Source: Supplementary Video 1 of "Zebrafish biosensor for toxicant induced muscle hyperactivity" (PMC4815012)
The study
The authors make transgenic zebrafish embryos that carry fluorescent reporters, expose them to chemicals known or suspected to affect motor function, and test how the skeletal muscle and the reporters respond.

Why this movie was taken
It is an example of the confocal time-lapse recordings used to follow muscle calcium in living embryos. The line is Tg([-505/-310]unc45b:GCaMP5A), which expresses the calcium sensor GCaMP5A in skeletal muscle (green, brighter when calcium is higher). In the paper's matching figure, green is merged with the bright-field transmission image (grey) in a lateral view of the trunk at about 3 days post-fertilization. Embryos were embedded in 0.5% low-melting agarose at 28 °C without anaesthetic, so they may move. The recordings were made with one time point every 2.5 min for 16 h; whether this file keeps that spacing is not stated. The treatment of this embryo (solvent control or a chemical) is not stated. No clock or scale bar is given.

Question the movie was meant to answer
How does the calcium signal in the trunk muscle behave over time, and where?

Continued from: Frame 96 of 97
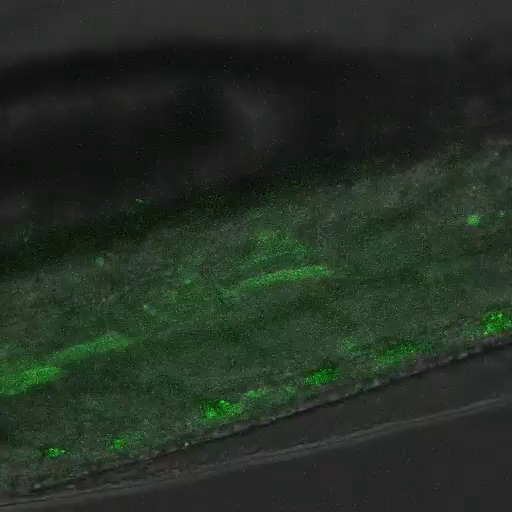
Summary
In this roughly 3-day zebrafish, trunk fibres normally raise cytosolic calcium when motor neurons trigger store release, and SERCA pumps return it to the store. GCaMP5A shows muscle that is mostly at rest but interrupted by probable calcium rises. A lone fibre lit at frame 10, a ventral group at 11 and scattered spots at 15–17, with faint or local rises at 30, 38, 42 and 51. A dorsal marginal band followed at 54, headward groups at 60, a multi-segment activation at 68, a dorsal group at 75 and ventral blocks at 76. The main group events cleared by the next new image. At frames 54, 60, 68 and 76 the trunk also changed shape or view and then returned, as contraction and relaxation would do. Later, one fibre stayed bright from about frame 82 to 90; several streaks then persisted from 94 to 96. The yolk extension's tip drew back headward, and its interior darkened abruptly at frames 38–39 and never cleared.

Every sixth frame of the file repeats its neighbour, so it holds only 80 different images. Their 79 intervals span 3.3 h at 2.5 min each; 16 h would need about 12 min each. Real times therefore remain uncertain.

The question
The movie answers partly. Calcium signal is low and diffuse for most of the recording, without a lasting rise across the whole muscle; resting signal instead drifted down by nearly 30%, mostly in the first two-thirds, which bleaching or sensor loss could explain. Transients occur in single fibres (frame 10), ventral muscle (11, 76), dorsal muscle (60, 75) or most of the muscle in view (68, up to about seven times rest), and recovery is seen at frames 12, 62, 69 and 77. Prolonged rises appear in a few fibres near the end (82–90, 94–96). Zebrafish trunk calcium rises decay in 1–2 s in younger embryos (PMC6862566), so sparse sampling hides the true duration and frequency of twitches, and movement, focus and sensor amount affect brightness. The supplement titles this movie "Muscle hyperactivity", but with one embryo of unstated treatment and no matching GCaMP5A control, it cannot show that a chemical caused the activity. Dorsal and ventral are inferred from the yolk extension and fin fold. Small patches along the dorsal margin are probably not muscle transients: they persisted while the muscle flared and recovered, and stand out more late partly because the muscle around them dimmed.

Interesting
First, the late fibres stay bright longer than the earlier groups. This could reflect membrane damage, failing calcium clearance or repeated firing; I am moderately confident in the persistence, but not its cause. Fast imaging with a calcium-insensitive red reference, a membrane-damage dye and blocked motor transmission would separate these.

Second, dorsal fibres lit at frame 75 and ventral fibres at 76, whereas both did at 68. Zebrafish primary motor neurons for dorsal and ventral muscle are separate cells (PMC3570319), so the pools could be recruited differently, although sparse sampling and movement make this tentative. Motor-neuron and muscle calcium could be recorded together, with acetylcholine receptors blocked as a control.

Third, the yolk extension lost its transparency, falling to well under half its first transmitted brightness by the end while the muscle beside it kept its own. Yolk rearrangement, deterioration of the yolk or its covering, or a lasting local tilt could do this. I am confident in the darkening, not its cause, nor in any link to the late fibres, which appeared much later. Untreated embryos mounted and lit the same way, with focal stacks through the yolk, would test whether it belongs to treatment, imaging or normal growth.

